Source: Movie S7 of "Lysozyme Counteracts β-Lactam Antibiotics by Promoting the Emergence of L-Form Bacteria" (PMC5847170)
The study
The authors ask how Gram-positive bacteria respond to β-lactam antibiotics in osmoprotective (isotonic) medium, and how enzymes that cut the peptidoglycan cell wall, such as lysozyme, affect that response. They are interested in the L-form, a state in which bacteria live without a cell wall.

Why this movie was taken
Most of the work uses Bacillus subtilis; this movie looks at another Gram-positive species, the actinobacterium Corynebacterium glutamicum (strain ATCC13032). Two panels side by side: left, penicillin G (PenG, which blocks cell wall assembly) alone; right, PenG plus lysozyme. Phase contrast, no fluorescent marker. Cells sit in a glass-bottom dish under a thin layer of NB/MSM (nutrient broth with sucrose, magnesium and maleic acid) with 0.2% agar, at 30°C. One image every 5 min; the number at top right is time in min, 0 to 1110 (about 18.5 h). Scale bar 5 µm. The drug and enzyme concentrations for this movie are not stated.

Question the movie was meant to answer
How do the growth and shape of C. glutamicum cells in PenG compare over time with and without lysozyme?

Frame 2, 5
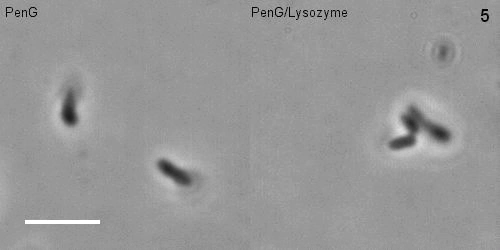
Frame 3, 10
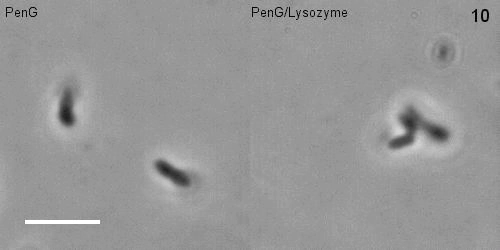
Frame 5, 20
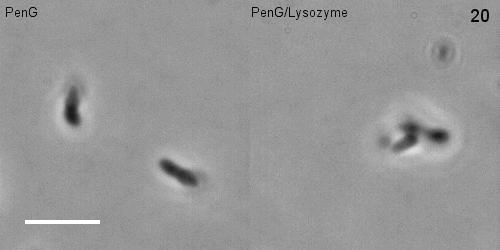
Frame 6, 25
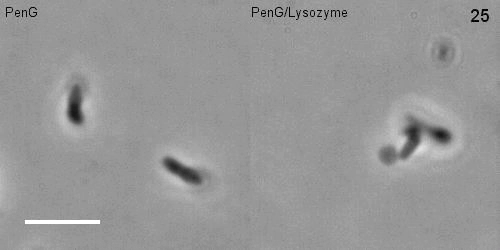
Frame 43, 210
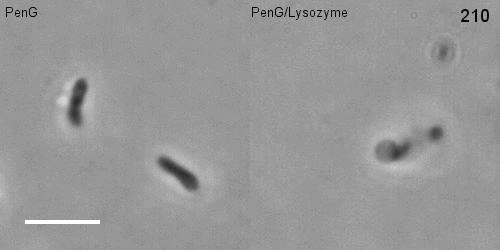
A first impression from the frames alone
The founding sphere holds more volume than the rod it seems to come from, yet the rod stays dense and nearly full length. Frames: the sphere is about 1.3 µm wide by clock 25. The touching rod, about 2 µm by 0.7 µm, stays dark, and it is still about 2 µm long when the sphere slides off near clock 225-250. Geometry from these rough sizes gives about 1.1 µm³ for the sphere and 0.7 µm³ for the whole rod. Partial outflow through a polar hole therefore does not balance easily, and the sphere slides freely as if untethered. Inference: the founder may be the whole protoplast of the junction cell, which fades to faint material, or an unseen fourth protoplast settling into focus, since the body goes from blurred to sharp at clock 10-25. The alternative is strong water uptake plus rapid resealing of the donor rod. This revises the notes' polar-bleb reading and matters for how L-forms escape in pole-growing bacteria.

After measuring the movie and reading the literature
Big escaping sphere probably drained its neighbouring rod partly
In the one C. glutamicum event filmed, the wall-less founding sphere looks larger than the rod it touches, but that rod thins and pales just as the sphere appears, so part of its contents most likely came out through its tip and took up water.

First, what cannot be settled: this is one event in one cluster, in phase contrast without a marker. Membrane continuity, flow of contents and true volumes cannot be tested, and the volume balance does not close.

When lysozyme opens the wall of a penicillin-treated bacterium, the cell body can squeeze out and live on as a wall-less sphere. The first reader noticed that the sphere founding this C. glutamicum colony looked too large to be a partial outflow from the rod it touches, and proposed that another cell, or an unseen one, was the source.

The size comparison holds, modestly. The sphere is about 1.17 um wide, the rod's starting volume about 0.57 um3, ratio 1.5, range 1.03-2.13 under the errors I assumed. The rod stays near full length until the sphere leaves its side at clock 225-230.

The claim that the rod stays dense does not hold. Between clock 0 and 20, while the sphere appears beside its free pole at a site that was empty in the first frame, the rod narrows from 0.69 to 0.56 um and loses 46% of its darkness per length. The three other measurable rods change by +1 to +10% over the same frames. The junction cell, proposed as donor, has not fallen by clock 15 and still holds about four fifths of its darkness when the sphere has reached full size. A fourth cell drifting into focus is less economical but remains possible, since the sphere sharpens while the cluster pivots.

The paper's B. subtilis movie shows that a full-length rod beside a large sphere needs no other donor. One isolated rod pales by 27-35%, depending on the baseline, while its side sphere grows. But of three budding rods that I could follow, only this one paled clearly; a second lost about 12%, and a third, with a small bud, none.

Other measurements also count against certainty. Rods can pale without a visible sphere, both in this cluster and in B. subtilis. The donor rod re-darkens after clock 25. The darkness it lost by clock 15 is not matched by the sphere seen then. Refilling from the junction cell would explain the re-darkening, but so would focus. Neither the waist nor the constant distance proves a neck.

My reading, partial polar outflow plus swelling, is therefore the likeliest (0.65) but inferred. The source paper reports L-forms emerging from walled cells in this movie and nucleoids leaving B. subtilis rods. The nearest mechanism, polar puncture, filling and scission, is described for endolysin-treated Listeria. What is added is a set of measurements of one more example.

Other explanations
1) Whole protoplast of the junction cell: 0.05. For: it fades over frames 7-45. Against: it still holds 22.5k at frame 4 and 18.9k at frame 6 of 22.9k with the sphere already there, and lies at the rod's other end.
2) Unseen fourth protoplast coming into focus: 0.15. For: gradual sharpening at frames 2-6; cluster darkness jumps 58.4k to 66.9k at frames 5-6; the rod could have paled for its own reasons. Against: site empty at frame 1; total never exceeds frame 1 (73.5k); coincidence with a loss not seen in the 3 other rods over the same frames.
3) Rod and junction cell share cytoplasm and both drain through the free pole: 0.10. For: rod re-darkens as the junction cell pales; the three-body sum returns to its start. Against: focus and uncertain borders would do the same.
4) Cannot be assigned: 0.05. Separately, blur or halo bias could remove the 1.5-fold size excess itself (4% of draws with my assumed errors, more if the bias is larger).

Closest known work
PMC9981463 (opened, passages; nearest in mechanism): Listeria and Enterococcus with phage endolysin; punctures, preferentially polar in Listeria, turgor-driven filling of an attached bleb, then scission. Same sequence; other species and enzyme, with cryo-tomography. PMC5847170 (opened; source): emergence in this movie and, with nucleoid marker, in B. subtilis; no volumes. PMC4244569 (opened, passages): C. glutamicum L-forms with D-cycloserine; no emergence geometry in the passages read. PMC10272550 (opened, passages): B. subtilis escape after gradual bulging; differs. Dominguez-Cuevas 2012: seen only as cited. Left as new: size and darkness measurements of one C. glutamicum emergence.

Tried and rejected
Neck from the dark gap: a merely touching pair at frames 48-52 gives similar gap greys. Tether from constant distance: other cluster members are equally steady. Volume balance from widths: too noisy in both species. Whole-cell PenG darkness as a control: fluctuates, one cell 17.7k to 13.3k at frames 1-6, so the per-length measure was repeated on the other rods; the PenG panel is a different field and cannot report focus in the lysozyme panel. Local-halo background: halo-dependent. mmc4 automatic survey: tracks jump between touching objects, so only visually checked rods are quoted. One script failed, redone.

